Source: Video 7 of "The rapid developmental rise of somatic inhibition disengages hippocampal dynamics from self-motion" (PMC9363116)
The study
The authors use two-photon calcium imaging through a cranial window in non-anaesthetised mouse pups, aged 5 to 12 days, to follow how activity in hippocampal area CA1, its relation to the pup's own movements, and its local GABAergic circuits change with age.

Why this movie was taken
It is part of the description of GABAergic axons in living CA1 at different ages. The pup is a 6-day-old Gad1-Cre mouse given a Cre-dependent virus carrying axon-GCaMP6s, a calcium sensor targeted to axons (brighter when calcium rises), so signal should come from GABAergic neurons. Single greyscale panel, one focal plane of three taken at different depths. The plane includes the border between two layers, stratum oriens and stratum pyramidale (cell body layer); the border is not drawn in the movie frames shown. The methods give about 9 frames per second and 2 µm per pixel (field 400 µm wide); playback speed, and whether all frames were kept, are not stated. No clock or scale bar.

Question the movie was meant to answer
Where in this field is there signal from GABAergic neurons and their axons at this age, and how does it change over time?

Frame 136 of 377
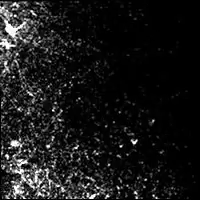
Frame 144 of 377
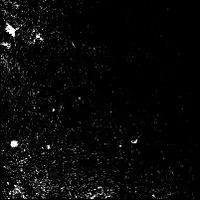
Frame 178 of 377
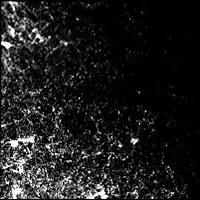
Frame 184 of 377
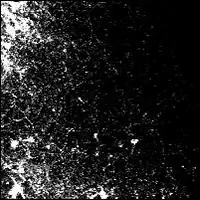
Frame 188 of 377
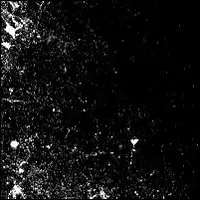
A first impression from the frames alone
Distant cells change appearance together during a middle epoch of roughly 14 s, then revert. From about 178 to 301 the knobbed process becomes thick in several episodes, the lone cell fills out and shows its long process (188-260), and the corner cell usually looks compact and diamond-shaped. Before this (33, 48, 136, 140) and after it (358, 366, 367) the corner cell instead shows a V-like side branch, while the knobbed process and the lone cell's long process are weak or absent, even in the strong episodes at 323 and 358. Either a slow network or behavioural state changes which interneurons and branches join each burst, or the tissue drifted slowly in depth and back. Constant round-soma outline does not exclude drift, because that soma is close to the display limit. The distinction matters, since it decides whether cell-selective participation is real.

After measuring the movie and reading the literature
Cells join bursts variably; no shared middle state
In a 6-day-old mouse hippocampus, three distant features that seemed to switch together for about 14 seconds turn out to vary separately: two are seen mostly in the largest bursts, which cluster mid-movie, and the third follows its own cell body throughout.

The cause cannot be tested here: this movie has no depth marker, movement trace or muscle record, and only one middle stretch. What can be tested is whether three distant features switch together between frames 178 and 301. They do not.

Two of the three are concentrated there. The knobbed process is on in eight runs, six of them from 177 to 305 and two earlier (43-45, 146-151). The lone cell's long process is on in six runs, five of them inside; its body also fills out at 1-5, 137-138, 149-155 and 342-343.

The third, the corner cell's side branch, appears whenever its own soma is bright, inside and outside (rho 0.82 and 0.74). Matched for soma and background, it is as bright in the middle as elsewhere (101/152/203 against 93/165/202). Its contrast is somewhat lower there at medium and high background, so the cell looks compact under a clipped display.

Five of the movie's six largest bursts fall in the middle, and knob and long process scale with burst size over 16 bursts (rho 0.70 and 0.80). Once size is removed, the two are unrelated (rho 0.16; -0.02 without burst 360). Whole-field patterns show the same: belonging to the middle adds nothing after burst size and time separation (coefficient 0.002).

Several results go against a simple size account. Size-corrected knob and process values are still highest in windows overlapping the middle. Burst 360 is large, yet the knob is 49 where size predicts 135 (p 0.010) and the process 16 against 50 (p 0.040), while the corner cell, its neighbour and two lower cells match prediction. That burst was chosen after looking, and neither value survives correction for eight features. Similar local losses occur between middle bursts. I infer ordinary variable participation, about 75% likely together with the size effect.

Drift away and back is unlikely: quiet-frame structure is conserved (0.89-0.97) and changes one way without returning; the long process is still seen in quiet frames after 301. A real movement at 324-339 is detected, so burst 322 is set aside. A small offset remaining at 360 is not excluded, although the surroundings of both features match there as well as in burst 297.

The paper uses the movie to show where axonal signal is absent before P9 and was not found to analyse it by burst. Variable burst participation is already described for neonatal CA1 pyramidal cells (PMC9762703). What remains is one anecdotal GABAergic example, of low interest.

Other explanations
1) Depth excursion matching 178-301 and reversing (about 5%). Against: noise-corrected quiet-frame correlations 0.89-0.97 between blocks, no return to the start (1-60 v 302-345 0.944; 1-60 v 178-240 0.940); lateral shift at most 0.05 px; long process in quiet frames 3.5, 3.1, 6.6, 5.7, 5.1, 6.5, 8.3 and lone soma 45, 40, 53, 67, 65, 70, 70 by block: a small one-way change, drift or resting calcium, still present after 301. For: with the left 35 columns excluded, 178-240 is the least like the start apart from 346-377 (0.916).
2) Small depth offset after movement at 324-339 hiding features at 360 (about 10%). For: border shifts to 5 px, template correlation falls to 0.52 (the measure does see motion); quiet correlations lowest for 346-377 (0.89-0.95); quiet knob 7.2 and one punctum 18 v about 50, from 8 frames. Against: no border shift at 360; surroundings of the knob and lone cell at 360 match the middle bursts as well as burst 297 does (0.85 v 0.83; 0.80 v 0.81), shift at most 0.05 px, while moved burst 322 gives 0.72 and 0.71. Burst 322 is discarded as evidence of silence.
3) Slow network or sleep-wake state (about 10%). For: large bursts cluster in one stretch. Against: no same-epoch pattern term; knob and process not linked after size; one stretch only; no behavioural record, so untested.

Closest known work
Nearest: PMC9762703 (opened, passages): in neonatal mouse CA1, neurons join about 10% of network bursts at P4 and patterns recur as motifs. Same: variable cell participation in bursts, same region and nearly same age. Differs: pyramidal cells; here GABAergic elements. PMC9363116 (source, opened): interneurons at P5-8 join movement-linked bursts; does not analyse who joins each. PMC6428725 (opened, passages): adult CA1 oriens interneuron dendrites vary by branch and by locomotion; adult, GCaMP6f. PMC7318612 (opened, passages): axial shifts of several microns change brightness of small structures; the relevant artefact, adult cortex. Left as new: only an anecdotal P6 GABAergic example in one movie.

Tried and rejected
Epoch as a whole-field pattern change: seen in raw similarity, gone after burst size and time separation. Side-branch loss in the middle: not seen in soma- and background-matched brightness. Purely burst size: not enough at 360, though that test is post hoc. Knob and lone cell as a linked pair: no correlation beyond size. Drift and return: not seen in quiet frames. Repeated frames: none. The 360 difference map has its two deepest losses at knob (-120) and lone cell (-64), but leaving out single middle bursts gives 2-25 local losses as well, to -95 at the knob in 229 and -83 beside the corner cell in 297, so such losses are also ordinary inside the epoch. Ten keyword searches (nine used) found no paper on this exact point; coverage is limited.

